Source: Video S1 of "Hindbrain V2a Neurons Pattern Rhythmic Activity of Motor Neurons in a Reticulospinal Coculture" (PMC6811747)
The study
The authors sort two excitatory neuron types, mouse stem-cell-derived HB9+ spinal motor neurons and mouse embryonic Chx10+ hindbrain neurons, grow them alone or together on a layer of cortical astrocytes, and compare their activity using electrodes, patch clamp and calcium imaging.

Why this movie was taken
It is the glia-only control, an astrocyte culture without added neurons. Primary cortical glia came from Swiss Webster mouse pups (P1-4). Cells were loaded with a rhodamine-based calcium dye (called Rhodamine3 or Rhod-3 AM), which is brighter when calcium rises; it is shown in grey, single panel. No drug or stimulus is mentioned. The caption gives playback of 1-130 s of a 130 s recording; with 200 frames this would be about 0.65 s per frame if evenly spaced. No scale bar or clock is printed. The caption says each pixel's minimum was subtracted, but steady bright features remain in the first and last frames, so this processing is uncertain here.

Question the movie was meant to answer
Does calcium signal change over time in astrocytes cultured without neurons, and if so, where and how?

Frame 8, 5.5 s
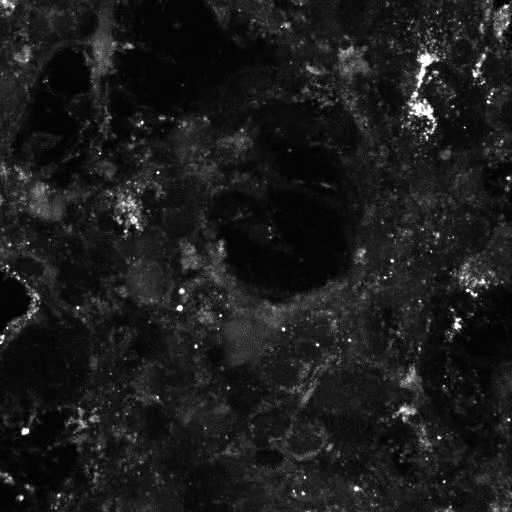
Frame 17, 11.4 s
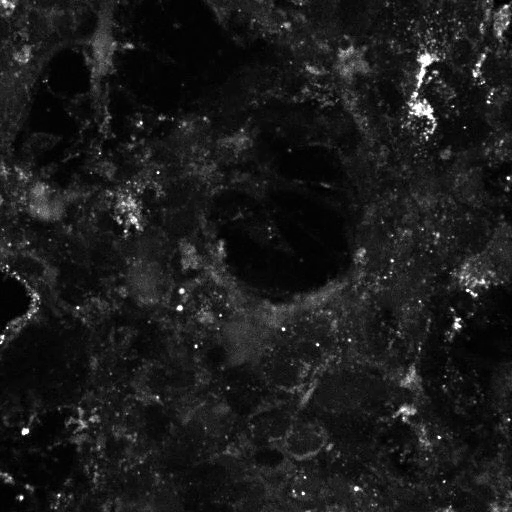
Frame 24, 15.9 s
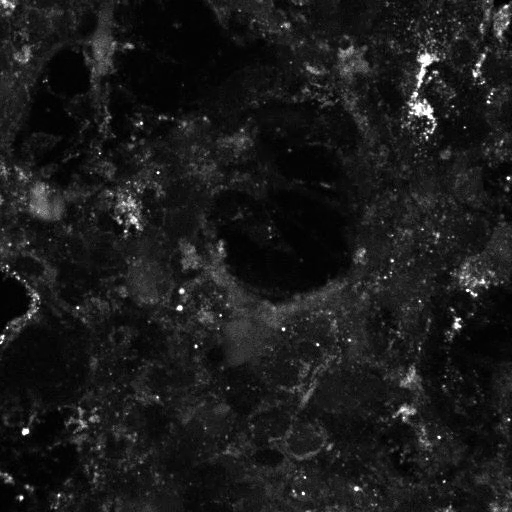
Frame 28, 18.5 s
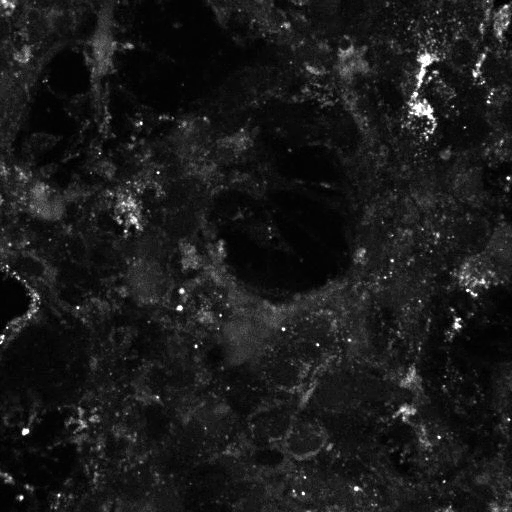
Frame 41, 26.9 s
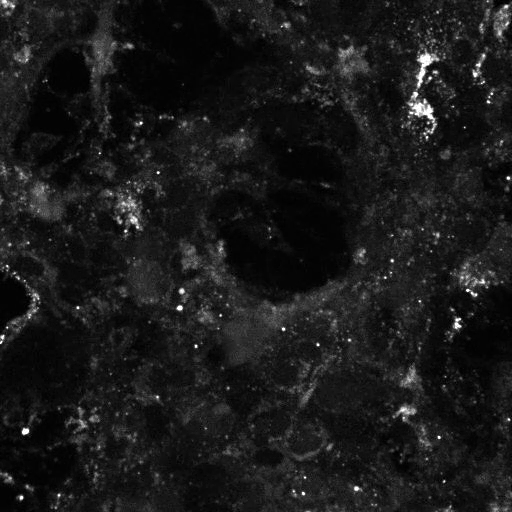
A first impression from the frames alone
Brief flashes may recur at a near-regular interval of about 7–8 s, with an occasional missed beat. My notes called these flashes irregular. The logged times, however, are about 1.6, 10.7, 19.8, 25.0, 31.5, 40.5, 49.0, 56.7, 63.9, 72, 78.8, 87.2, 102.1, 109.3 and 116–118 s. Most gaps are 7–9 s, two are 5–6 s, and one of about 15 s is close to two normal gaps. Inference: a small domain may act as a pacemaker, for example by store refilling and release or by a periodic entry pathway, while its neighbours fire without such a rhythm. A serious alternative is the video codec. The mean gap is close to 12 frames, a common keyframe spacing, and this region is dim. The jitter and the strong process-shaped flash near 31 s argue against a purely codec origin. The count in the summary (about 17) exceeds the times listed here, so the regularity needs a blind test.

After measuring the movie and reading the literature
A glial patch flashes about every seven seconds
In one dish of brain glia without added neurons, one small patch brightened about 17 times in 130 seconds, roughly every 7 seconds, but once we allow for having picked the most even of 41 flashing sites, its spacing is not reliably more regular than random flashes separated by a short recovery pause.

The tests that would show a pacemaker either came out against it or could not be run. No drug, calcium-free or marker data exist, and there is only one glia-only movie. Among 41 flashing sites found blindly, this patch is the most even, so it was in effect hand-picked. Simulated fields of 41 randomly firing sites contain one as even in 5-10% of runs with recovery pauses of 1.9-3.9 s, and in 26% with 4.5 s. The autocorrelation shows no significant rhythm, and the evenness fades at stricter detection thresholds.

The flashing itself is real. A dim patch of the glial sheet, beside a bright star-shaped body, brightens 17 times in 200 frames by about 30%, at most 59%, for about 1.6 s each. The same area lights nearly every time, with one wider event at frame 48. All 15 times listed by the first reader match, and two missed flashes were added, one of them filling the supposed missed beat. Video compression steps come every 30 frames and are unrelated to the flashes; drift is at most 0.2 pixel; dim and quiet control areas do not flash like this.

The spacing averages 7.2 s with CV 0.23. Taken alone it is more even than random firing with a 2.6-3.9 s pause, but not with a 5.2 s pause. A recovery pause after each randomly triggered flash is the simplest account. One result favours something more: 3 of 41 sites are this even, more than expected for pauses of 2.6-3.2 s, though as expected for 4.5 s. Thus neighbours are not all without rhythm, but 38 of 41 are less even. What sets the pause, store refilling or otherwise, is untested. A thin process lights slightly earlier in a few events, but its average lead is weak.

The source paper mentions only spontaneous calcium flux and 'slow waves' in astrocytes; Figures 1, 3, 4 and 5 plot no glial trace. The three other movies opened are neuron cultures and gave no convincing match. Recording times in Methods and caption conflict, so the seconds carry uncertainty.

The nearest paper opened, PMC2917103, describes spontaneous spikes in cultured newborn mouse cortical astrocytes as random triggering plus recovery. What remains new is modest: a faster, local example in one movie. The cell could also be a contaminating oligodendrocyte-lineage cell.

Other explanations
(1) Local noisy oscillator or pacemaker, about 15%. For: CV 0.23, spectral peak 7.63 s, 3 of 41 sites even. Against: not significant after selection (P 0.05-0.26), no significant autocorrelation, threshold dependence, 16 intervals. (2) Flashes driven by a process entering from lower right, about 10%. For: in some events (frames 28-30, 74-75, 132-134) that process lights one or two frames earlier. Against: average lead weak (z at most 1.8), zero-lag correlation of the process with the core 0.09-0.28, and the process's own 9 events have CV 0.84. (3) Contaminating oligodendrocyte-lineage cell or residual neuron: a question of cell identity that cuts across the others, about 15%. For: no marker; cultured oligodendrocytes show local repeated transients without neurons (PMC7438061). Against: broad sheet-like shape; no electrode activity in astrocyte-only cultures, n=3. (4) Codec, focus or motion artefact, under 2%. (5) Detector alone imposing the regularity: not supported by injection or full-pipeline simulation.

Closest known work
PMC2917103 (passages read), the nearest: newborn mouse cortical astrocytes in culture, unstimulated, Fluo-4, about 20 C. Same: repeated spontaneous spikes explained by random triggering plus a recovery time; fast, regular spiking when the interval is near the recovery time. Different: single-cell spikes sampled every 3 s with about 20 s recovery. Left as new: a sub-region with 7 s intervals, about 1.6 s wide events and CV 0.23-0.34, in one movie. PMC10754692 (passages read): spike model with store refilling; quotes CVs from 0.17 (hepatocytes) to 0.94 (astrocytes). PMC7438061 (passages read): repeated local transients in cultured oligodendrocytes without neurons, linked to store-operated entry; different cell type. PMC8533159 (passages read): review; local astrocyte transients occur at rest. PMC7957061 (passages read): model of 100-500 Hz fluctuations; not comparable in speed.

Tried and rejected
Keyframe origin rejected. Drift or focus rejected. Detector-made regularity not supported. Strict clock: best-fit period 7.62 s, vector length 0.64, chosen over many periods and not separately tested. Pacemaker against selection: not significant. 'Neighbours fire without such a rhythm' is partly wrong: 2 other sites of 41 (338,128: 9.9 s, CV 0.33; 256,120: 6.9 s, CV 0.33) are similar at 3 sigma, but 38 of 41 are less even; at 5 sigma, of 8 sites with 10 or more events, 3 have CV 0.34 or less, and one of the two band sites rises to 0.40. Process-driven triggering: weak. First run of the selection test failed with a coding error and was repeated. Not possible here: removing calcium or emptying stores, raw stack, cell markers, a second glia-only movie.

